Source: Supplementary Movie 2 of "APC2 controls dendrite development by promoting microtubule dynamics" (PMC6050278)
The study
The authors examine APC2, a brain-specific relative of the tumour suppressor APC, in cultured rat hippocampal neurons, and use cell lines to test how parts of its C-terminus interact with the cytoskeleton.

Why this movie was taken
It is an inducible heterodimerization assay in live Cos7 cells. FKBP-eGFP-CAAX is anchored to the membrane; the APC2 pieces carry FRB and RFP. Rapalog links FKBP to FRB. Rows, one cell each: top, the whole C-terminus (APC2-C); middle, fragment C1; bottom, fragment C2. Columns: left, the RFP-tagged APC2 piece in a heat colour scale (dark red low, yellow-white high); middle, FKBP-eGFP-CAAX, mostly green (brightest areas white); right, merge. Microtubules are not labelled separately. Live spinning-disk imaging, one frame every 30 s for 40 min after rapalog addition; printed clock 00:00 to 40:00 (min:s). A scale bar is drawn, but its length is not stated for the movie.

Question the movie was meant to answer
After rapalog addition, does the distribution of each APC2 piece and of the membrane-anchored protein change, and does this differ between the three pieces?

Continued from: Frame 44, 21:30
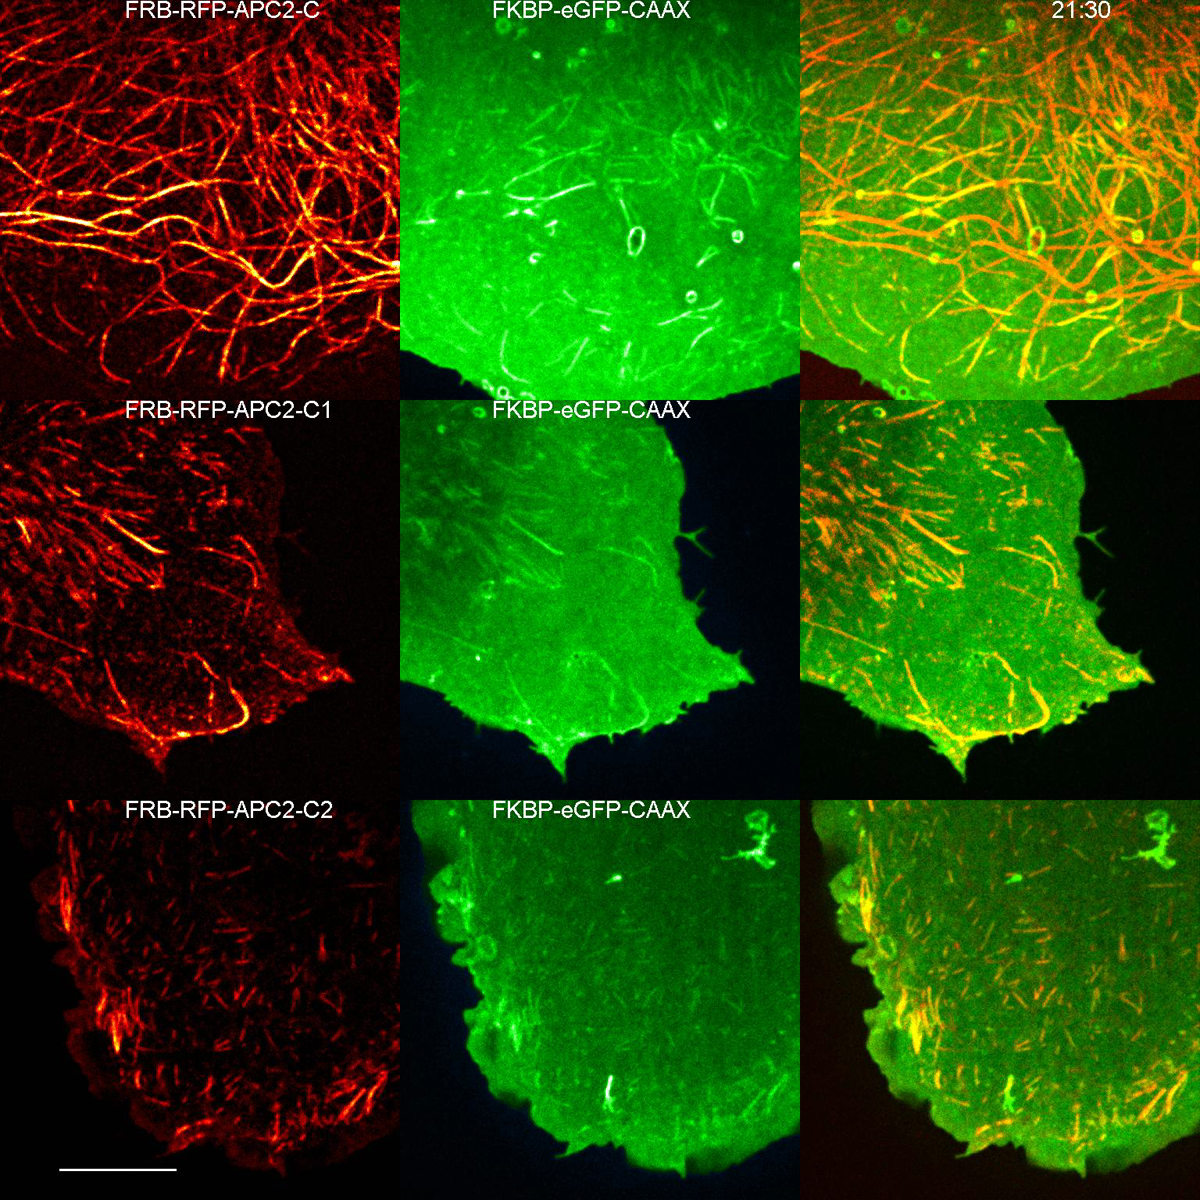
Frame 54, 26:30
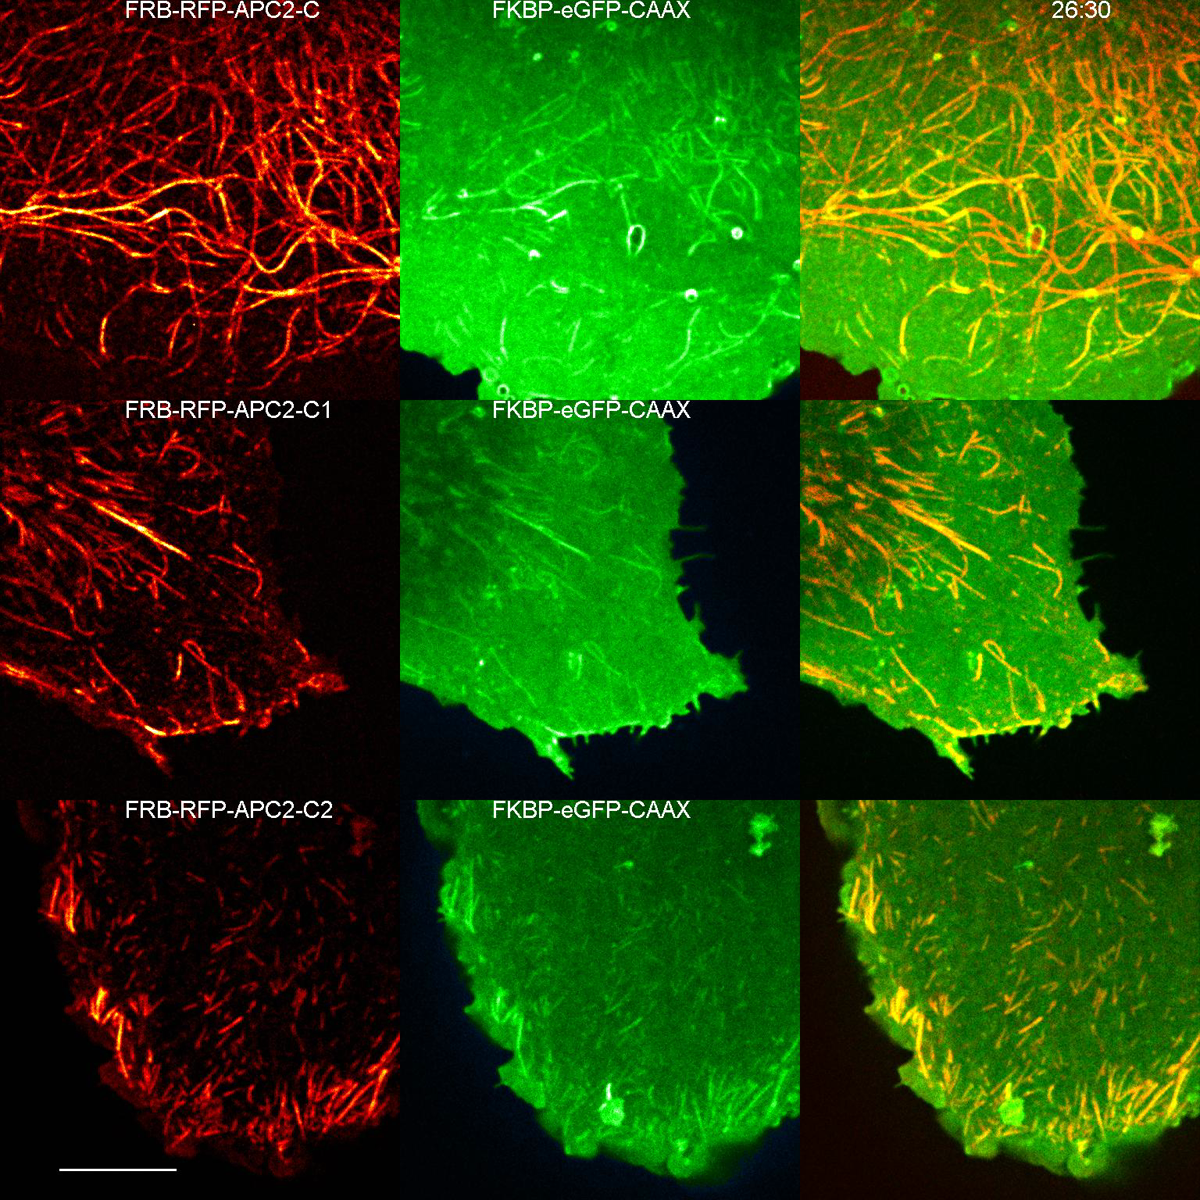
C2 dashes now hold their ground, and the membrane anchor holds with them. In the interior, more than half of the C2 signal stays in place between frames, against little more than chance at the start, and CAAX dashes matching it are spread throughout, so crowding at the margin is not required. Some dashes still slip along their own axis, as slowly growing ends would. Membrane-coupled C2 probably tethers microtubule ends or short lattice stretches; without tubulin, slowed growth cannot be told from C2 staying behind on the lattice. Along the lower margin, C2 and CAAX dashes multiply into a dense, roughly radial band as the lamella draws back.

C1 filaments lengthen further while puncta thin out, although the lamellar film fades only slightly, so some C1 remains on the membrane. CAAX draws a long line along the brightest fan filament. This again favours capture on the lattice, although regrowth or focus could contribute. One filament near the lower margin now bends into a hairpin.

APC2-C extends its CAAX line along the thick interior bundle, while some filaments near the margin shorten or disappear from view. The CAAX rod in the C2 cell gives rise to a rounded patch with little C2, supporting a membrane fold.

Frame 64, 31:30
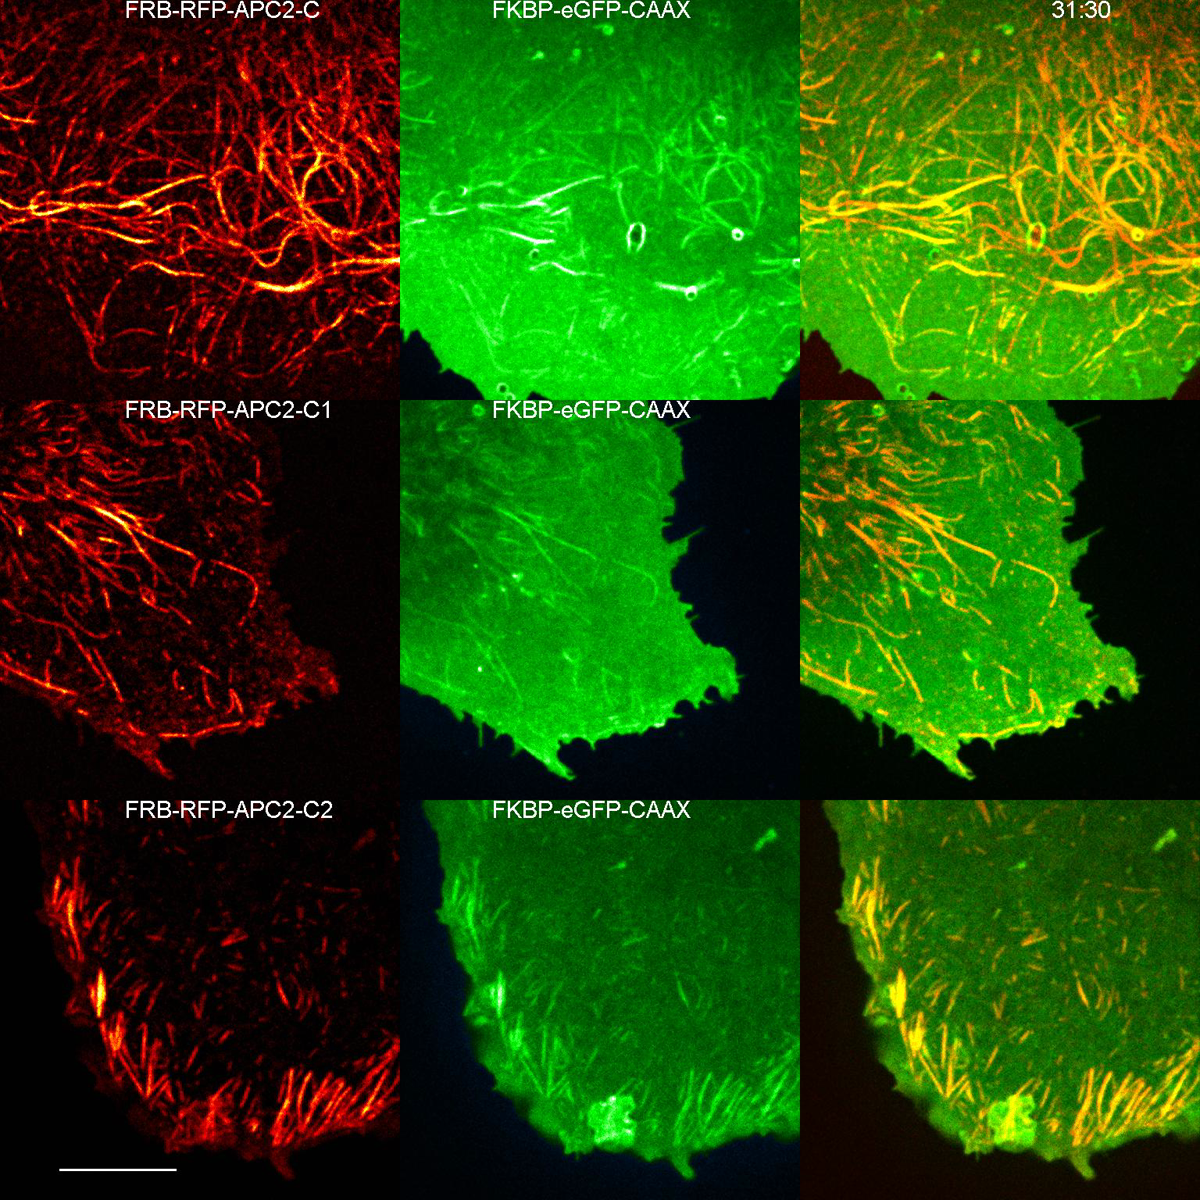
Membrane contacts keep multiplying in the APC2-C interior even as the APC2-C signal itself declines. CAAX brightens along several strands at the end of the thick interior bundle, outlines a near-circle of curled filaments deeper inside, and by about 30:00 marks a thickened filament segment nearer the lower margin. The anchor therefore gains on the filaments while APC2-C does not, as expected if more of each filament lies against the membrane. RFP bleaching could explain the APC2-C decline. Neighbouring microtubules may be bundling where membrane-linked APC2-C holds them, though overlap could look similar. Close to the margin, APC2-C filaments become sparser and shorter, and their CAAX lines weaken.

C1 filaments extend from the fan toward the side margin, where one keeps the arched shape it has had since about 21:30, with a faint CAAX match; the earlier hairpin is gone. C1 therefore still follows filaments, but its CAAX lines no longer strengthen.

C2 and CAAX streaks behind the lower margin lengthen into a coarser, roughly parallel array that stays largely in place, while interior dashes become somewhat sparser. Long, standing streaks favour C2 spread along held microtubule ends, or bundled tips, over moving tip comets. The lower CAAX patch widens and now overlaps a C2 film, so membrane folding alone may not explain it.

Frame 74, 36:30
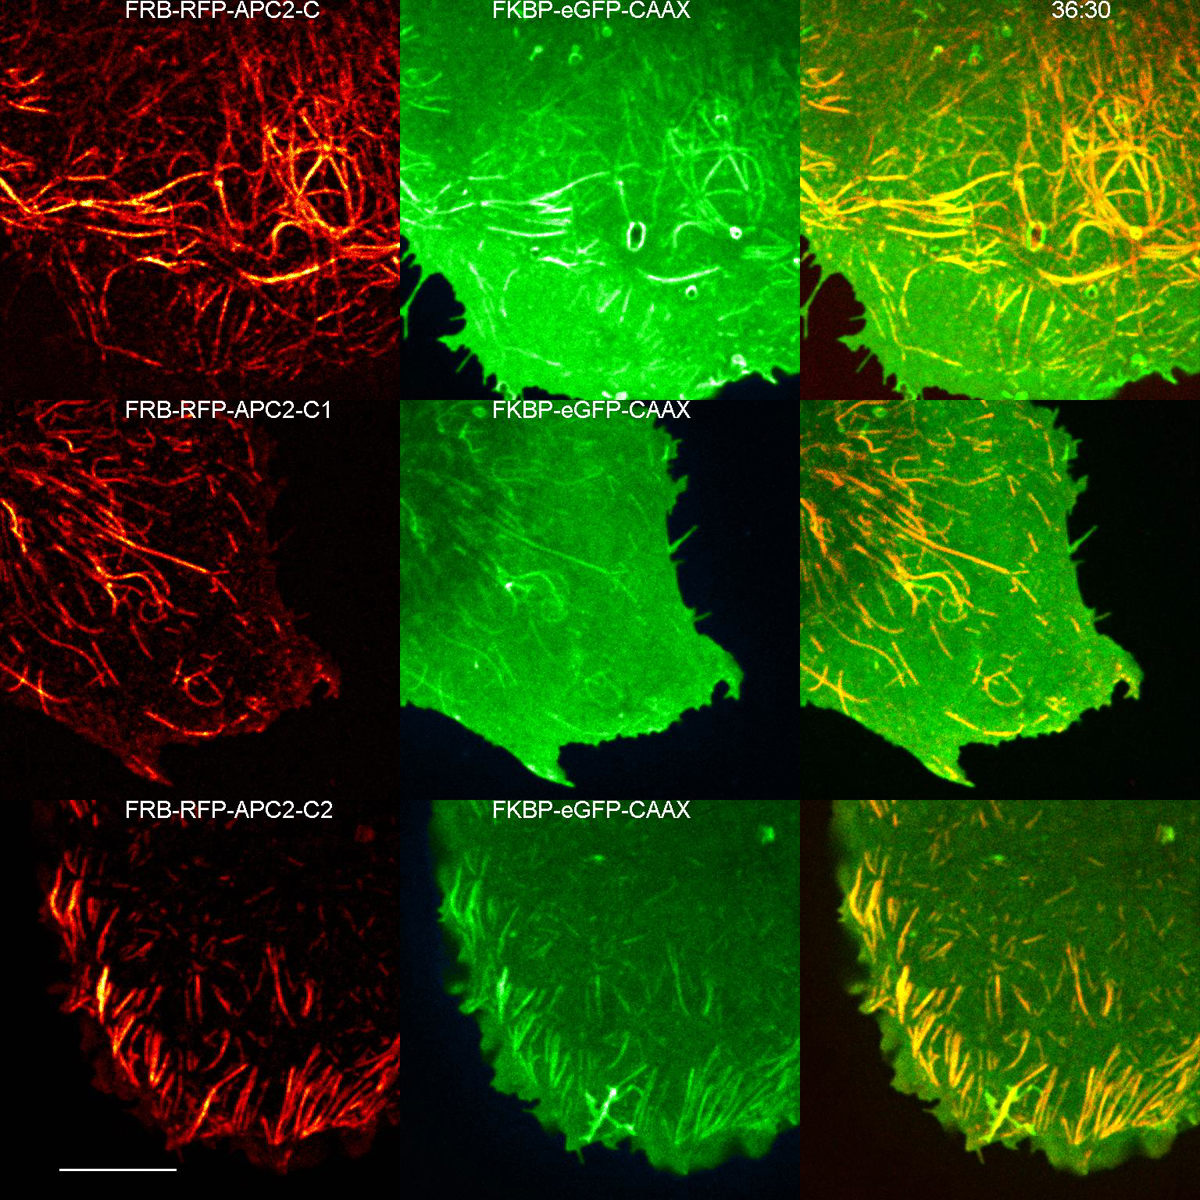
APC2-C filaments keep gathering membrane anchor, mainly deep in the cell. CAAX traces the interior filament circle and a neighbouring arc more strongly, and its lines inside the cell lengthen further. Behind the lower margin short APC2-C filaments and matching CAAX lines multiply, but the long filaments seen there earlier do not return. Short segments could be microtubules broken or shrunk by membrane tethering, or the parts of longer ones that touch the membrane. The margin itself draws back on one side, leaving thin retraction fibres.

C1 stays on filaments, but many are now curled. The filament that curved along the side margin is lost from about 35:00, while a small ring forms near the lower margin and tangled loops appear mid-cell, the latter matched by CAAX. Motor or growth forces acting on membrane-held microtubules could curl them, though this remains a guess.

C2 and CAAX streaks lengthen in the interior as well as in the marginal band. One interior streak has kept its place since about 31:30 while growing longer, so it is not a travelling tip; C2 may be coating a tethered microtubule from its end backward, or following an end that grows slowly. The left lamella swells around 35:30, then retracts. The CAAX patch collapses into a branched rod, partly matched by C2, consistent with a membrane fold meeting C2-bearing filaments.

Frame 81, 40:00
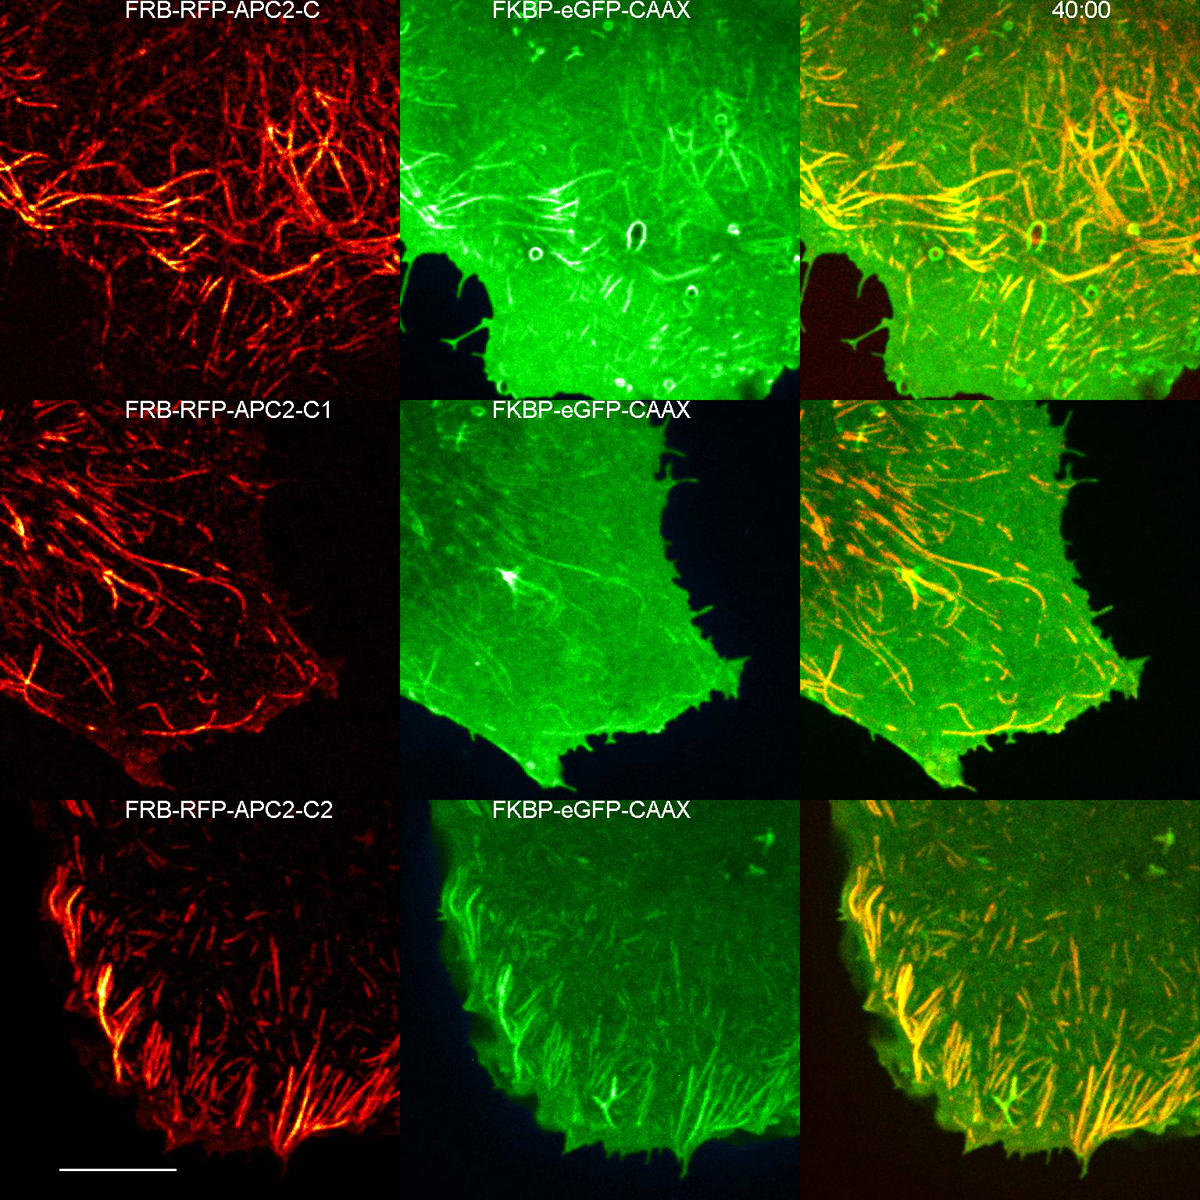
The APC2 pieces end the movie still on filaments, with the membrane anchor concentrated along them. Such double labelling is what microtubules tethered to the membrane would give. APC2-C's interior circle opens, and its CAAX outline and neighbouring arc fade, while the thick bundle keeps strong CAAX strands. Capture therefore looks reversible where filaments move, or leave the membrane or focal plane. Short CAAX lines persist in the lamella as its retracting side draws back further, and APC2-C filaments are by now shorter and more broken than in the first half.

C1's small ring breaks into short curls, but long filaments again reach and curve along the side and lower margins, as regrowth or C1 rebinding would produce. CAAX builds into a branched patch on the mid-cell tangle.

C2 and CAAX streaks thicken at the left margin and converge on a pointed protrusion below, probably where microtubules bundle. Interior and marginal streaks now mostly stand still between frames. The branched CAAX rod shrinks with little C2, favouring a membrane fold.

All three pieces thus seem to bridge microtubules and membrane. On their filaments the anchor stands roughly a quarter above the adjacent membrane for APC2-C and C2, but about a sixth for C1; APC2-C does so over the longest network, C2 on streaks densest near the margin. One cell each and no rapalog-free control limit that comparison.

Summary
Rapalog links each FRB-tagged APC2 piece to the membrane-anchored FKBP-eGFP-CAAX, so a piece that keeps its grip on microtubules should tie them to the membrane. At 00:00 APC2-C and C1 line long filaments, probably microtubules, C2 marks short dashes resembling growing ends, and CAAX is nearly even. All three pieces brighten within two minutes, for reasons the movie cannot separate. CAAX lines appear on APC2-C filaments near the margin from about 3:30, and weak CAAX enrichment is present on C1 and C2 by 07:00, reaching about 10% on C2 dashes by 12:00. In the APC2-C cell, contacts zip along a thick interior bundle between about 13:00 and 17:00, then multiply through the interior until about 36:30. C1 passes through a phase of short segments, puncta and a lamellar film, most fragmented around 14:00 to 18:00, before longer filaments return from about 21:30. C2 dashes change place within 30 s at first, but increasingly stand still from about 16:00 and lengthen into fixed marginal streaks by 31:30 to 40:00. Most CAAX remains diffuse throughout. Filament-bound APC2 probably traps diffusing anchor where microtubules touch the membrane and draws more of them in.

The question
The movie answers this partly. CAAX clearly changes in all three cells, from even at 00:00 to APC2-matched lines by 21:30 and later. The APC2 pieces change too: C1 and C2 gain a dim lamellar film, C1 filaments fragment and partly recover, and C2 turns from moving dashes into standing streaks. The anchor following filaments and filaments being brought to the membrane look alike here; the authors describe the membrane displacement as microtubule recruitment. The pieces differ less in onset than in pattern. APC2-C forms the first clear lines, at the margin, and the longest network; C1 and C2 begin similarly weakly. C1 levels off from about 24:00 at roughly 17% above adjacent membrane, whereas APC2-C and C2 reach about 27% by 40:00. One cell per piece, uncontrolled expression, display-scaled images, no rapalog-free control and no tubulin label prevent firm ranking or proof that the lines are microtubules.

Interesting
First, C2 dashes stop moving and lengthen (00:00 to 12:00 versus 26:30 to 40:00); one interior streak stays in place for over eight minutes while growing. Membrane-coupled C2 could hold or slow growing ends, or spread back from them; in other cells, high levels of the APC C-terminus shift EB1 from ends to the lattice [PMC4895226]. The arrest of the dashes is clear, its mechanism is not. Faster imaging with EB3 and tubulin labels, and mutation of any EB-binding motif, would test it.

Second, CAAX segments extend and merge along a filament bundle (APC2-C, 13:00 to 17:00). This zip-like spread fits tethering that brings neighbouring stretches to the membrane. Confidence is high for the spread, moderate for the cause. Imaging depth with tubulin labelled, as by TIRF, would show whether filaments approach the membrane.

Third, long filaments give way to short segments, in the C1 cell between 5:00 and 18:00, partly reversing, and in the APC2-C cell later; others curl into hooks, loops and near-circles (APC2-C at 31:30, C1 at 36:30). Tethering might break, shorten or bend microtubules while growth or motors push them, or only change where APC2 binds. Confidence is low for cause, because focus, bleaching and edge retraction also vary. Tubulin imaging with and without rapalog, and motor inhibition, would separate these.

